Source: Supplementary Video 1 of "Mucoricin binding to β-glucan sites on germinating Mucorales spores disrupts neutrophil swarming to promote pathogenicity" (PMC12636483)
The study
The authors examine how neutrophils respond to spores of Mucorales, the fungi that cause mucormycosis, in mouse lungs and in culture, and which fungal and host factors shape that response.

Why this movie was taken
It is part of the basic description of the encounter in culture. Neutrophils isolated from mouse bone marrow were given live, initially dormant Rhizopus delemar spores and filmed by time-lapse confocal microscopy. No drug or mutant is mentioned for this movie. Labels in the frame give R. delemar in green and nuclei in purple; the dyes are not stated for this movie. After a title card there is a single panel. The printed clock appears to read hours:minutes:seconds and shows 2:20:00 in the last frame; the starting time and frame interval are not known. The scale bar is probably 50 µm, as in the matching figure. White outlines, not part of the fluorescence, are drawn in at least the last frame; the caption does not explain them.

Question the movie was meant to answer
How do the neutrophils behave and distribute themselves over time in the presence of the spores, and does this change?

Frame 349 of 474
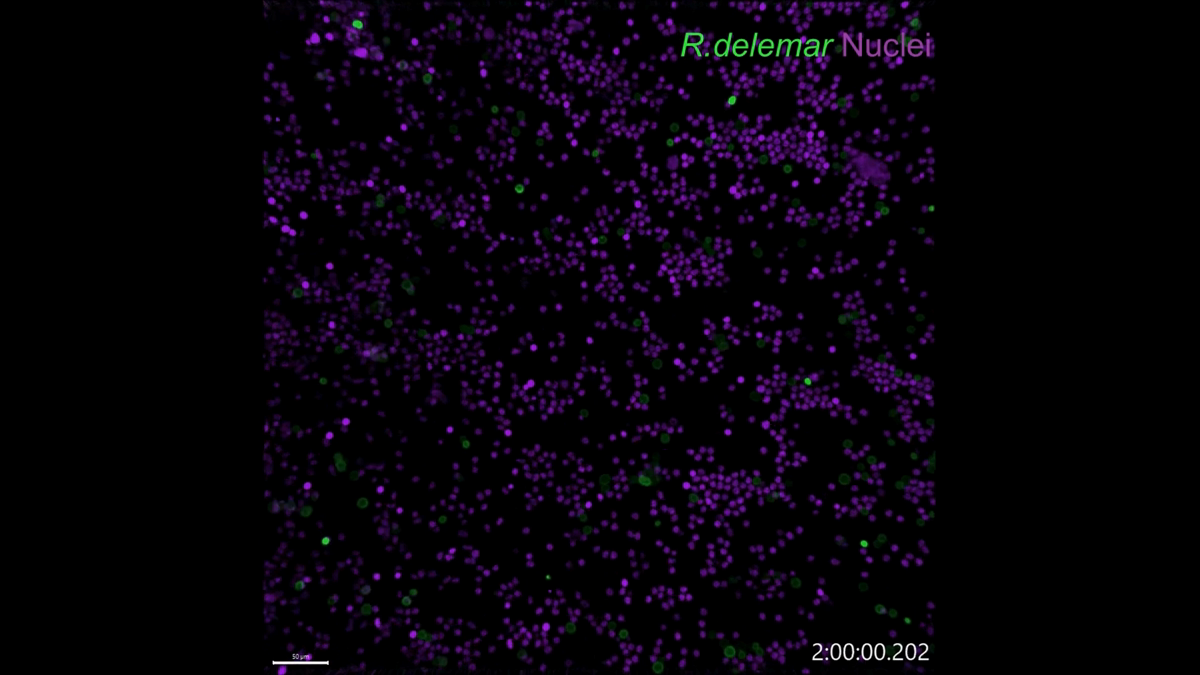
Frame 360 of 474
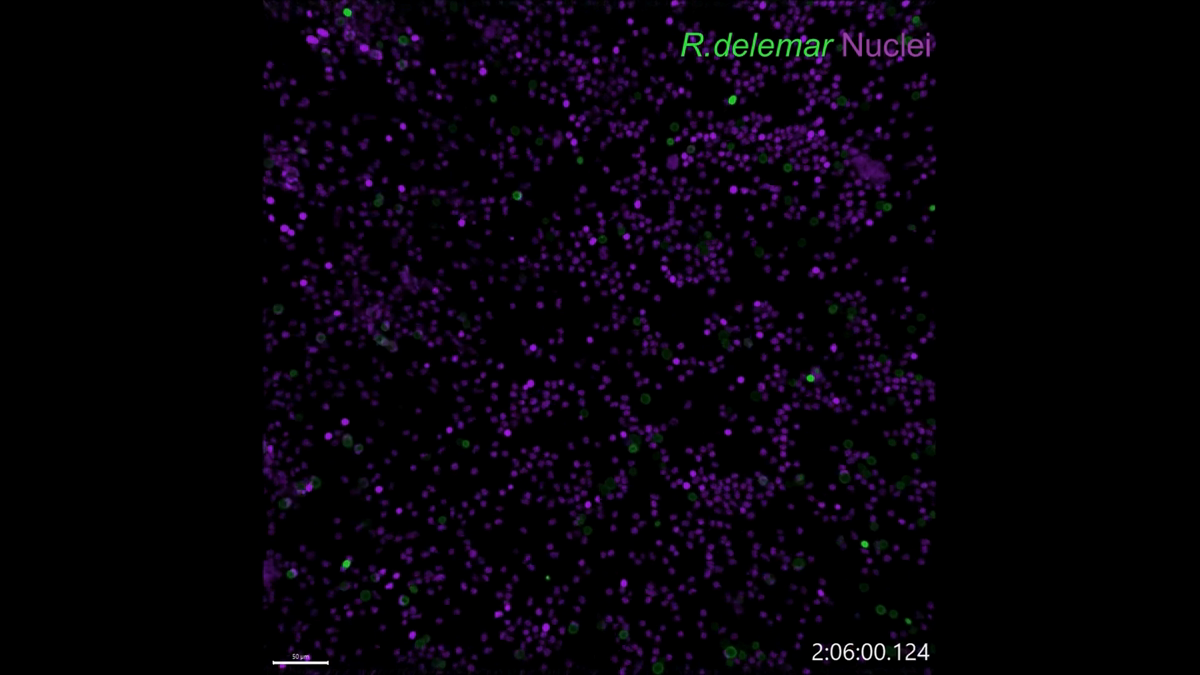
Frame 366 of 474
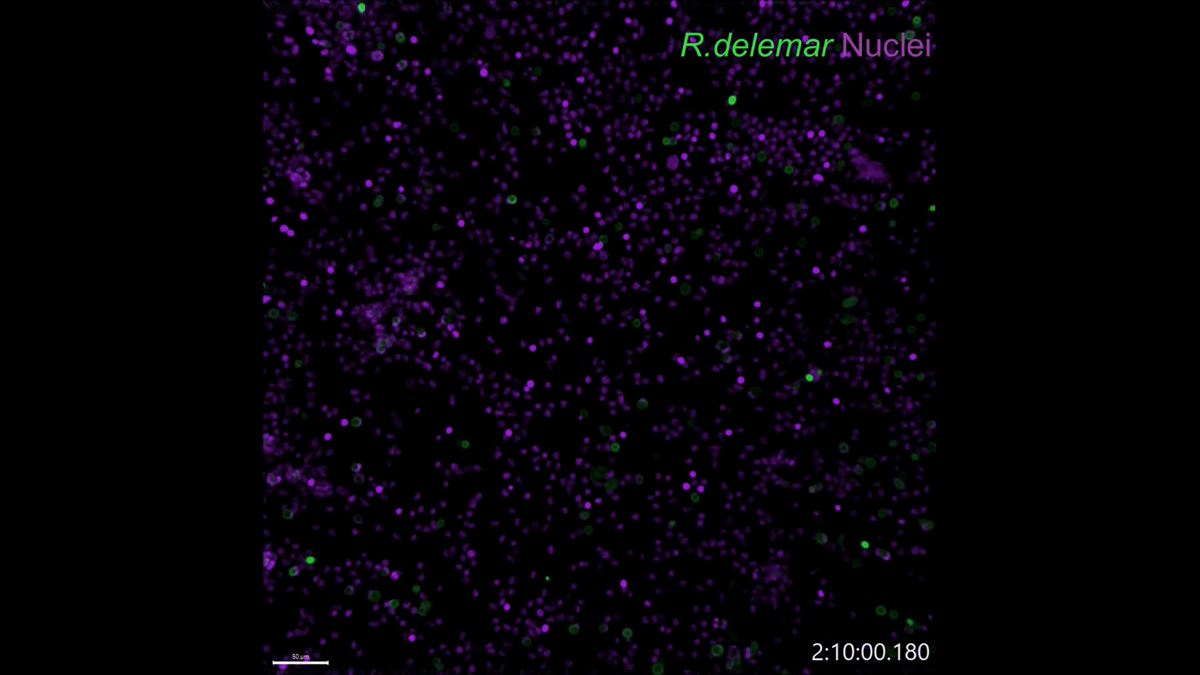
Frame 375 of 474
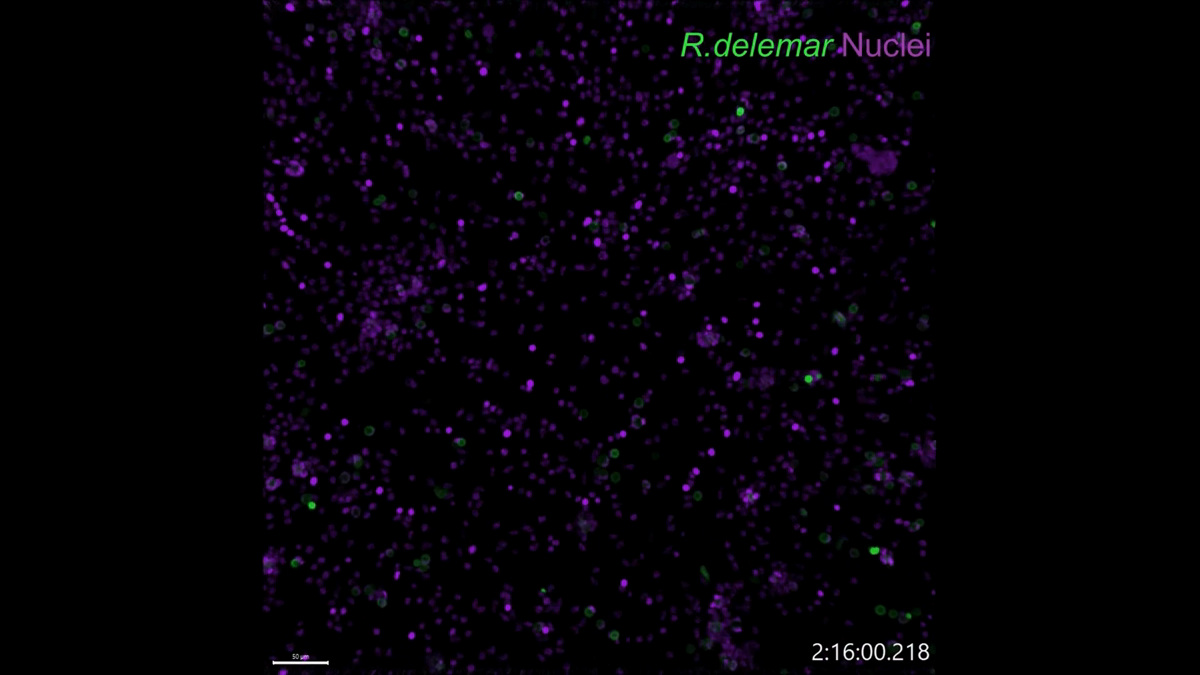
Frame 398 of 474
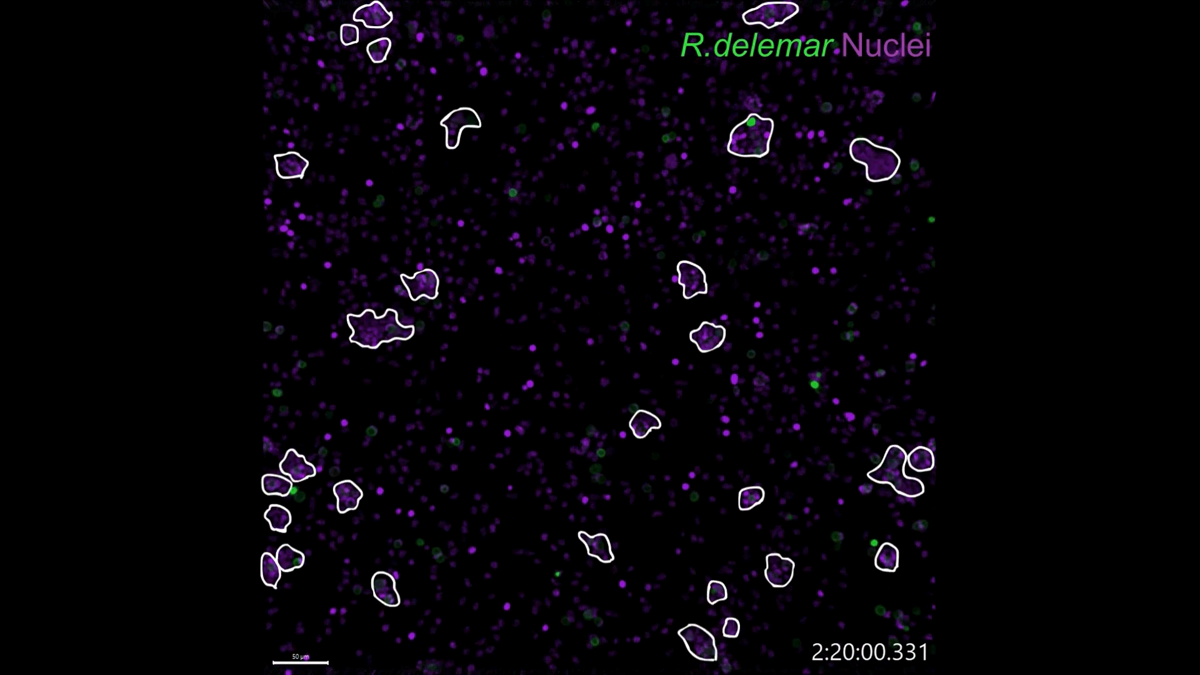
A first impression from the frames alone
Neutrophils disperse almost completely before they cluster. Seen: groups that lasted about two hours break into evenly scattered single cells at about 120-130 min, and only afterwards do small knots form, often on ground where cells were scattered. Established: swarming is usually described as convergence on a target, and integrin adhesion and detachment are regulated during activation. Inference: a release or mobilisation step, perhaps loss of cell-cell adhesion or a switch to polarised crawling, may have to precede target choice. The early groups are therefore not seeds of the later swarms. This two-step order is separate from the speed of the front.

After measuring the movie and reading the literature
Resting cell patches loosen while swarms begin forming
In one film, mouse neutrophils sat almost still in patches for nearly two hours with fungal spores, then began to move and lost their patchy pattern, but swarms started before and during this loosening, so it was not a clean step that came first.

The test that the claim most needs came out against it. If neutrophils must scatter before they cluster, a patch under a future knot should thin out first. Nine of 28 measured knots lay on an early patch, and only three of those nine sites fell to the field average before the knot rose. Gathering also starts too early: none in 10 of 10 intervals starting at 80-98 min, two events at 100-104 min, six at 120-124 and nine at 122-126, while dispersal runs from about 120 to 132 min. At top left a swarm formed straight from a packed patch while the rest of the field was still patchy. The second deciding test, following cells of one patch to their knots, cannot be run: linking after about 128 min is close to chance.

The dispersal itself is real in this one field. Nuclei shift about 1 px per image until about 118 min, then by 4.5 µm or more at 132 min, and they elongate. Variance over mean of counts, with equal numbers of nuclei, falls from 1.50 at 110 min to 1.05 at 132 and 0.91 at 136, with 0.97 expected by chance. It falls outside the knots too. All four strictly defined patches lost half their excess density between 118 and 136 min, though one ended dense again. Focus loss is unlikely, but detections fall by 30% and knots are under-counted.

The early groups are neither clear seeds nor irrelevant. Eleven of 28 knot sites were sparse early by count, yet as a set the sites were richer than average (p 0.007-0.017), and final density still correlates 0.26 with the early map.

What is seen is a switch from stillness to motion that loosens a resting pattern while swarms begin. Why it happens is untested: no adhesion, integrin or actin readout exists, and timing by spore swelling comes from the paper, not from my measurement. Undirected mixing alone does not fit, so recruitment probably helps empty the patches. Visible spores are enriched in knots at two of three thresholds, with a borderline result at the other.

Fig 2A pictures the sequence without comment; Fig S7 shows another experiment. The nearest paper opened, PMC10777075, already describes random motility turning into chemotaxis and clustering. What remains is a small case: almost still, patchy cells in a dish losing their pattern as motility begins. The other two movies cannot test it.

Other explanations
1. Directed recruitment empties patches, without a separate dispersal. For: gathering at 100-104 min; 6 of 9 knots on early groups rose without full thinning; growing overlap with dispersal. Against: clumping also falls outside knot areas by 124 min; patches loosen into separate cells in the crops. About 20%, and very likely a contributor.
2. Active release of cell-cell adhesion as a required step. For: patches held about two hours, then loosened within minutes. Against: isolated and grouped cells were alike nearly still, nothing shows that they adhered, and a swarm formed from a packed patch. No adhesion test exists in the movie. About 8%.
3. Focus or detection loss. For: 30% fewer detections, halved amplitude. Against: half-maximum nuclear area did not grow (33 to 28 px), stationary bright nuclei stay sharp, clumping falls after equal thinning. About 4%. It may still bias the late values.
4. Early groups move as units into knots. Against: break-up in crops; 11 of 28 knot sites sparse by count. For: residual enrichment and map correlation. About 3% as the general rule; individual fates cannot be followed at 2 min spacing.

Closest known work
PMC10777075 (opened, passages) is nearest: individual neutrophils switch from random motility to coordinated chemotaxis and then form clusters. Same: motility before clusters. Left as new: in this dish the cells start almost still and patchy, and the patch pattern is lost as motility starts.
PMC5027203 (opened, passages): CR3, β-glucan and matrix drive swarming and homotypic aggregation within 30 min; no prior dispersal in the passages read.
PMC7184738 (opened, passages): swarming on patterned Candida; no dispersal step in the passages read.
PMC12256248 (opened, passages): one neutrophil touching a hypha can start a swarm; resembles the local starts.
PMC6856356 (abstract only): dispersal after clustering, the reverse order.
PMC9308126 (could not be opened).

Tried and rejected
Raw green spore count (1003 spots at frame 315, nuclei leaking into green) and the 28-of-28 knots-with-spore result built on it, replaced by green-minus-purple counts. A gap-filling knot detector that also flagged early patches. A fixed-cut onset rule that left many tiles empty, replaced in a check. Front-speed slopes, too rough. Reading the 28-of-28 motility-to-knot lag as proof of dispersal first: the direct test gave 3 of 9. A patch-persistence score by intensity is not used, since field brightness changes. Single-cell tracking after about 128 min, near the scrambled null, so cell fate could not be tested.

